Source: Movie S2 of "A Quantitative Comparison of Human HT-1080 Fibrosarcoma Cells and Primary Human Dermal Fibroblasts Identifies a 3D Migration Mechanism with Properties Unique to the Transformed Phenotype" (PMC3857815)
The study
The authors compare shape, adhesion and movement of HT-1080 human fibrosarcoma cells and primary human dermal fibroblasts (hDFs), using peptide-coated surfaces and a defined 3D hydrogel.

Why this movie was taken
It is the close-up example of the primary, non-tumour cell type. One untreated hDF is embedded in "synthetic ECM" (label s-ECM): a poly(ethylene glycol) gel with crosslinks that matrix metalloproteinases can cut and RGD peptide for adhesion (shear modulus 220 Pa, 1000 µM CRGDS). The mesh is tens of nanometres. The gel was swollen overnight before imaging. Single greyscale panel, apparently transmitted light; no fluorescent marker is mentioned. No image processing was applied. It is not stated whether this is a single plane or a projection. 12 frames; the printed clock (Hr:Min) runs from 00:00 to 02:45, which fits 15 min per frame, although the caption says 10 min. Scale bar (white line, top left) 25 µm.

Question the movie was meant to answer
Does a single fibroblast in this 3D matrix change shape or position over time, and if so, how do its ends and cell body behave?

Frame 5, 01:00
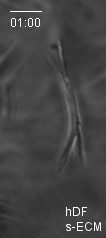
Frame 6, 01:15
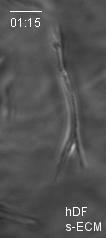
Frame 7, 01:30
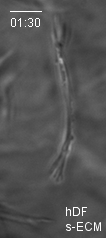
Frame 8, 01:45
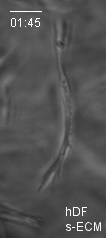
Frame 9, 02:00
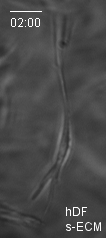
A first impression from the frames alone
Cytoplasm enters the future tail, then reverses and goes to the opposite end. Seen: at 01:30 the stalk next to the dark spot becomes thick and granular over about 15 µm. By 01:45 it is thin and smooth again and the mid-body is thicker. By 02:00 the thick body is moving the other way. Both ends carried extended processes throughout. Inference: protrusion did not set direction. It was decided late, by a reversible contest over where contents are pushed or pulled, perhaps through contractility, pressure or adhesion strength. The losing end was filled just before it became the tail, so filling a protrusion is not by itself commitment. The notes describe the reversal but its trigger is unexplained.

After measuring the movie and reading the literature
Fibroblast briefly fills the end it then abandons
One skin fibroblast stretching both ways in a soft gel briefly thickened in its upper arm, thinned it again within 15 minutes and left by the lower arm, which had kept growing; this looks like an ordinary two-ended stretch followed by release of one end, not a reversal of the whole cell.

What cannot be tested comes first. The movie has no volume or nuclear label, no z-stack and 15 min sampling, so neither 'cytoplasm' nor any cause can be shown. The close-up is one cell and one event.

Fibroblasts in a dense gel often grow arms at both ends and must let one go. In this cell the stalk that became the tail does thicken. Its contrast width rises from 5.6 to 10.8 px over frames 5-7 and falls to 5.3 px in frame 8, a fall larger than any of 162 background changes, with frame 7 highest at 9 of 9 settings. The top quarter of the cell's contrast moves up and then far down, with frames 6-8 separate over 18 settings.

The reversal is not confirmed. The middle of the contrast never moves back (rows 125, 128, 131, 143, 149, 172). I withdraw an earlier 4 µm backward shift that depended on one setting. The lower end shows no sustained retreat, though its tip positions overlap in frames 5-7. This is better read as stretching both ways, then draining one side.

Focus counts against certainty: mid-body contrast drops at frame 7 and partly recovers. Flat background sharpness and an upper fork that keeps its contrast while the stalk thins argue that focus is not the whole story.

Repeats are few. In Movie S4, 1 of 4 measured fibroblasts shows the end later lost rising from 0.17 to 0.26 of dark signal before loss; but that end was already 0.18 earlier, and the winning end filled more. The other three do not show it; two of them shuttle mass between ends over hours. So filling before loss is not a rule, and 'filling is not commitment' holds at most for this one event. S16 and the HT-1080 half of S4 were only viewed.

The paper's Fig 3A shows this cell but begins at the filled frame and labels only extension, attachment, contraction and release. Fixed fibroblasts in the same gel are elongated, with vinculin at both ends of the one shown, which fits two attached ends.

The nearest opened paper, PMC9395190, already describes 3D fibroblasts with competing ends that move back and forth; losing arms that stay active and late commitment are known in other cells. What remains new is small: brief thickening of the arm about to be lost, in a PEG gel. One-minute 3D imaging of many cells with volume and nuclear labels would test whether arm filling predicts direction.

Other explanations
(a) Local focus or tilt change at frame 7: the mid-body loses contrast and partly regains it (0.481, 0.283, 0.382) and the spot looks darker. Against: flat background sharpness, a shoulder that advances over two intervals, and an upper fork that keeps its contrast while the stalk thins. About 22% as main cause; plausible contributor.
(b) Whole-cell polarity reversal by contractility or pressure: the median row never moves back in the typical setting and the lower end never clearly retreats. About 6%.
(c) Travelling fold, vesicle or overlapping object: the granular apex is continuous with the body in frames 5-8 and no separate object is seen. About 7%.
(d) Neighbour or dark spot as a bias: the spot moves before the cell reaches it; a neighbour lies near the winning end from frame 6 and meets it around frames 9-10. Untested modifier, not an alternative.

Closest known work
Nearest: PMC9395190 (opened). Fibroblasts in 3D cell-derived matrix show competing protrusion/retraction at both ends and contract on both sides of the nucleus; some move back and forth about a fixed centre. Same: 3D fibroblast, two competing ends. Differs: fibrous matrix, matrix-strain readout. What is left as new: brief thickening of the arm about to be lost, in a nanoporous PEG gel, which the passages read do not report.
PMC12757058 (opened): seesaw protrusive activity at tips of losing arms in HUVECs on networks. Same: the loser is transiently active. Differs: actin, not contents; cell type.
PMC10150694 (opened): neutrophil-like cells commit late; the losing front keeps advancing until late under stretch. Differs: cell type, channels.
PMC11062138 (opened): 1D-lane review; spread-oscillatory states, end competition, reversals. Differs: edge and nucleus positions on lanes.
PMC9982589, PMC7463699: search abstracts only.

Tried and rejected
Whole-cell reversal: rejected, median contrast row does not move back. My own earlier ~4 µm backward shift: withdrawn, it depended on one setting (a check against). Global defocus: rejected on flat background sharpness; local focus change: not rejected. Connected-component mask broke the cell up. Spot auto-tracking failed in frame 6. Texture peak fails as shoulder tracker in frame 5 and after frame 8. S4 UR, LL and UL cells as repeats: measured, no brief filling before loss; axis strips there can include neighbouring cells. HT-1080 control: viewed only.

